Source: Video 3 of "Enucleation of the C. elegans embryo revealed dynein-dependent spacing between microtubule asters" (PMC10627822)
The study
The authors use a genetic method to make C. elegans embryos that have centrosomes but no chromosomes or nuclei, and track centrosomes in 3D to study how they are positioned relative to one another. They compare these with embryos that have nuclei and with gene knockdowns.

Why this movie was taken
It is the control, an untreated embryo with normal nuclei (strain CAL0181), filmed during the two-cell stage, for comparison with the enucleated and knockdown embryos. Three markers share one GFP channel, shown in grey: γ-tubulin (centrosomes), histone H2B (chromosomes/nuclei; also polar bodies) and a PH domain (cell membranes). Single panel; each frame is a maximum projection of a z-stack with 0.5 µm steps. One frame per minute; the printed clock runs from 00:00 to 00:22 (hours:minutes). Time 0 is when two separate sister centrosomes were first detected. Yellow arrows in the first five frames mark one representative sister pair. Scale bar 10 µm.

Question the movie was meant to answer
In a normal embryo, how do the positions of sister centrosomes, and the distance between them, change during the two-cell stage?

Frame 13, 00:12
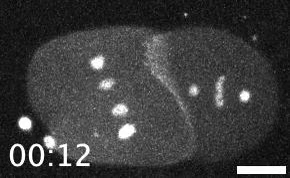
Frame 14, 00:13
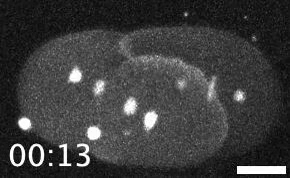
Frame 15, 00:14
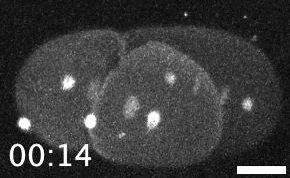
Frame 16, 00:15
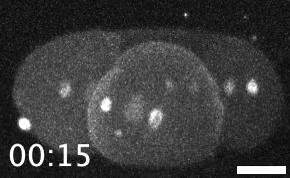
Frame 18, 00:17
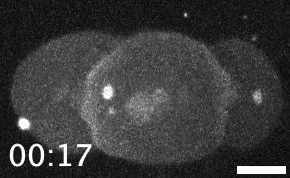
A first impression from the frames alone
The embryo appears to roll about its long axis inside the eggshell while AB divides. Frames: at 00:13 P1 reaches alongside AB at one flank of the embryo. By 00:15-00:17 that flank territory is hidden beneath ABp, and the outline has a fairly symmetric notch on each side. Over the same minutes the inner polar body moves from the embryo's edge to near its midline (about 8 µm across the long axis), and a small speck follows it. The outer polar body and the specks outside the embryo stay put, so stage drift or rotation of the whole sample is unlikely. Inference: after AB skews, the cell mass turns within its shell, from P1 lying beside AB to ABp lying over EMS. This would explain together why EMS's nucleus is never seen, why ABa's pole and chromatin fade early, and why ABp seems to cover other cells. It could come from chiral cortical flow acting against the shell, or from passive settling of the four-cell arrangement under the coverslip. For a centrosome study, part of the projected pole movement after 00:12 would then be rigid rotation. Established knowledge: chiral cortical flow accompanies AB skew. A whole-mass roll is a further step.

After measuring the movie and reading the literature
Dividing worm embryo tilts inside its shell
As the front cell of this two-cell worm embryo divides, one daughter comes to lie over its neighbour and a polar body slides about 9 µm to the midline while the shell stays still, but the flattened movie cannot show that the whole embryo rolls as one body.

The test that would decide this, 3D positions from the original z-stacks, cannot be run on a maximum projection, and the substitute, a rigid-rotation fit, did not favour a whole-mass roll. What follows is seen in one measured embryo and, by eye, in two others.

The embryo does rearrange inside a still shell. The outer polar body and two outside specks hold their height to within about 1 px, while the inner polar body moves from the lower edge to near the midline: 8.6 µm across the long axis between frames 14 and 19. A small speck follows a minute or two later. At frames 14-15 P1 lies along the upper flank beside dividing AB; by frames 17-18 that flank is vacated and ABp spans the middle over an unseen EMS. The reader's description is accurate.

The reading as a whole-mass roll is only partly supported. ABp over EMS implies that the dorsoventral axis points along the line of sight, but depth is inferred from brightness. Much of the centrosome movement needs no roll: the AB poles converge on the midline while their projected separation grows from 15.3 to 20.2 µm, as in-plane skew and elongation produce. Polar body and speck do not move in step; rigid fits leave errors of 9-11 px, barely improve on independent lines and give an unstable angle. The polar body also jumps posteriorly with the new furrow, so it is partly a surface passenger. Regional brightness gave no sign of a depth change.

Counting this embryo, the sequence appears in 3 of 5 nucleated embryos: here from the lower flank, in V1 control (partial) and klp-18 from the upper. V1 emb-27, with a multipolar division, and V5 zyg-12 do not match. The opposite senses argue against fixed-handed chiral flow as sole cause, provided no image was mirrored. No cause was tested. Coverslip settling is weak: Methods describe poly-L-lysine attachment and mention no compression.

The source paper does not mention this in the passages read. Its distances were measured in 3D, so rigid turning cannot bias Fig 2C. The nearest opened paper, PMC11194556, already shows AB and P1 rotating together in a stationary shell before skew; uncompressed AB also skews about 32 degrees out of the usual plane (PMC7394549). Only timing, and perhaps variable sense, is left as new, and two older papers on such rotation were not opened. I judge it a new example of a known kind, of low interest.

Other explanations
1) Near-rigid whole-mass roll (15%). For: polar body, speck and ABp pole shift the same way, ABa pole the other, shell marks still. Against: asynchronous movement, large residuals, unstable angle. 2) ABp bulges or crawls over EMS while ABa and P2 keep their angle (10%). For: the polar body jumps 8 µm posteriorly as the furrow forms. ABa and P2 lie near the axis and cannot report angle, so this is not excluded. Against: the upper flank is vacated rather than just covered. 3) In-plane AB skew alone: explains the poles reaching the midline, since projected length rises; does not explain EMS being hidden. 4) Chiral cortical flow as sole driver. Against: ABp starts from the lower flank in 1 and the upper flank in 2 of 3 matching embryos, on top in each, implying opposite senses. This needs correct near/far reading and no image mirroring, neither tested, and n = 3. 5) Settling under a compressing coverslip. Against: Methods give poly-L-lysine attachment and mention no compression; compression should keep the axis in the image plane (inference). Degree of compression was not measured. 6) Stage drift or sample rotation: rejected by still marks.

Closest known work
Nearest: PMC11194556 (opened at passages): cytokinetic-ring-driven rotation of AB and P1 together inside a stationary eggshell; whole embryo essentially free to rotate. Same: cell mass turning about the long axis within the shell during AB division. Differs: measured up to the onset of the skew, aligning the spindle in compressed embryos; here the change is during and after skew. What is left as new is only that timing, and possibly the variable sense. PMC7394549 (opened at passages): uncompressed AB also skews 31.85 ± 11.11 degrees clockwise, seen from the anterior, in the LR-DV plane. Same: AB axis leaves the AP-DV plane. Differs: consistent handedness, spindle only. PMC6803361 (opened at passages): rotational cortical flow at first division under compression. PMC5769634 (opened at passages): eggshell shape and diamond arrangement; no roll in passages read. Schonegg 2014 and Singh & Pohl 2014 seen only as cited, not opened; either could already describe this timing.

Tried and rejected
Rigid-roll fit with free depth per feature: little gain over straight lines, unstable angle, and the planned shuffle null was not completed, nor was the fit validated on a known roll, so it is weak evidence either way. Regional brightness as a depth proxy: nearly flat across frames 12-23, giving no support for a depth change. Drift or sample rotation: excluded. ABa pole fading: not counted, since poles disassemble after mitosis (established knowledge). ABp chromatin stays at y 105-109 from frame 13, near the axis, uninformative about roll. V1 and V5 were judged by eye, not tracked.

